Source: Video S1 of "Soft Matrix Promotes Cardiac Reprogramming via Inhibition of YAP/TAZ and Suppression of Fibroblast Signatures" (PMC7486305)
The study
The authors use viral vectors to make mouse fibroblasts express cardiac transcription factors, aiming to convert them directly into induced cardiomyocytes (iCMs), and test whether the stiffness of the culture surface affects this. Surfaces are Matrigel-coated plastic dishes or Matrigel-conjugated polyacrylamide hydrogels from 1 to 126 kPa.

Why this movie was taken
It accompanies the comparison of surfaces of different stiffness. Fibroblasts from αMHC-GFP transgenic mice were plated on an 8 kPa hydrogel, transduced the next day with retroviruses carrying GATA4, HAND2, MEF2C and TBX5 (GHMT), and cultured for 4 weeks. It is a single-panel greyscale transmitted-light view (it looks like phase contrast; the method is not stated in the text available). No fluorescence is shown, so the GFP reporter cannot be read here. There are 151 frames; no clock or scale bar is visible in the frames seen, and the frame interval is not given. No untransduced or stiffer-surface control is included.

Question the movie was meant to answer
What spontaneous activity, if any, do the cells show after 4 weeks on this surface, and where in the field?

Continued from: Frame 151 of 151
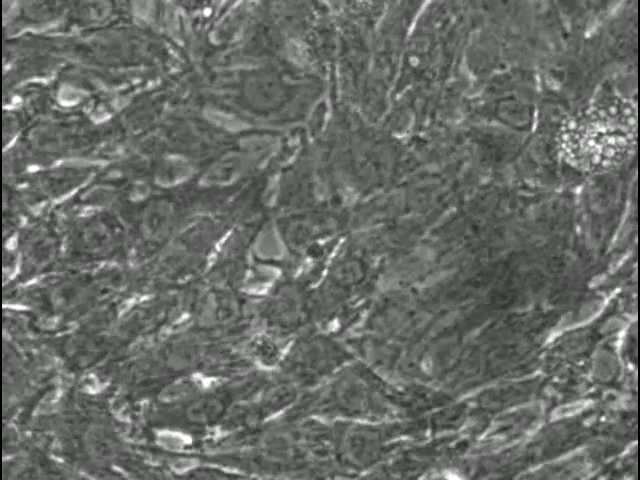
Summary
GATA4, HAND2, MEF2C and TBX5 are meant to replace a fibroblast's gene programme with a cardiac one. A functional iCM should fire, release calcium, shorten its sarcomeres and relax as calcium is pumped back, and on an 8 kPa gel that pull should drag its neighbours.

Here many cells do this repeatedly from frame 1 to 151, although each movement is only one to three pixels. The broad, flat cell off the wedge's tip is the clearest: its two ends draw together by up to about 10% and recoil, about three frames wide at half height, at frames 9, 33, 50, 65, 84, 98, 118 and 131, and it is shortening again at 151. The flat cell beside the granule-rich cell beats 13 times, about every 11 frames. The flat sheet between the wedge and the droplet-filled cell beats about every 10 frames on its wedge side. The wedge, the granule-rich cell, the beaded border and the droplet-filled cell are pulled and released by these beaters. Other cells, such as the large flat cell beyond the wedge's tip, stay still, so drift or focus cannot explain the motion. Fine texture is refreshed every 12 frames by video coding, a schedule the beats do not keep.

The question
After four weeks the sheet shows spontaneous, repeated beating at ten or so sites across the field. The strongest are off the wedge's tip, between the wedge and the droplet-filled cell, beside the granule-rich cell, around the round-nucleus cell beyond the thin spindle, and around the oval-nucleus cell beside the droplet-filled cell. Typical intervals run from about 7 to 19 frames and vary from beat to beat, so there is no common pacemaker and no wave crosses the sheet. The frame interval is unknown, so no rate per minute can be given. In other work, GHMT alone gave beating cells after about three weeks and few of them by four [PMC4579788], so the timing fits converted cells. Beating is strong evidence for working contractile machinery, but without GFP or an untransduced control the movie cannot exclude contaminating muscle cells, and without a stiffer gel it cannot show an effect of stiffness.

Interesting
1. Two distant sites stay in step: the cell beside the granule-rich cell follows the outer neighbours of the round-nucleus cell by four to six frames at all 13 of its beats. I am confident of the pairing, not of its cause. Slow conduction through fibroblast bridges, stretch triggering or an unseen shared pacemaker would all fit. Calcium imaging with a gap-junction blocker, and cutting the sheet between the sites, would separate these.

2. Between the wedge and the droplet-filled cell, the far side contracts two to five frames after the near side in eight of its nine beats, while other near-side beats go unanswered. This could be two cells with a partly blocked connection or a contraction travelling along one cell. My confidence is moderate. Membrane staining with fast calcium imaging would tell; connexin 43 staining would show the contacts.

3. One rounded cell is packed with refractile droplets, probably lipid. It is pulled by its neighbours, and I saw no beat of its own. It could be adipocyte-like, contaminating or stressed. Lipid dye, perilipin and PPARγ staining, with lineage tracing and an untransduced control, would separate these.

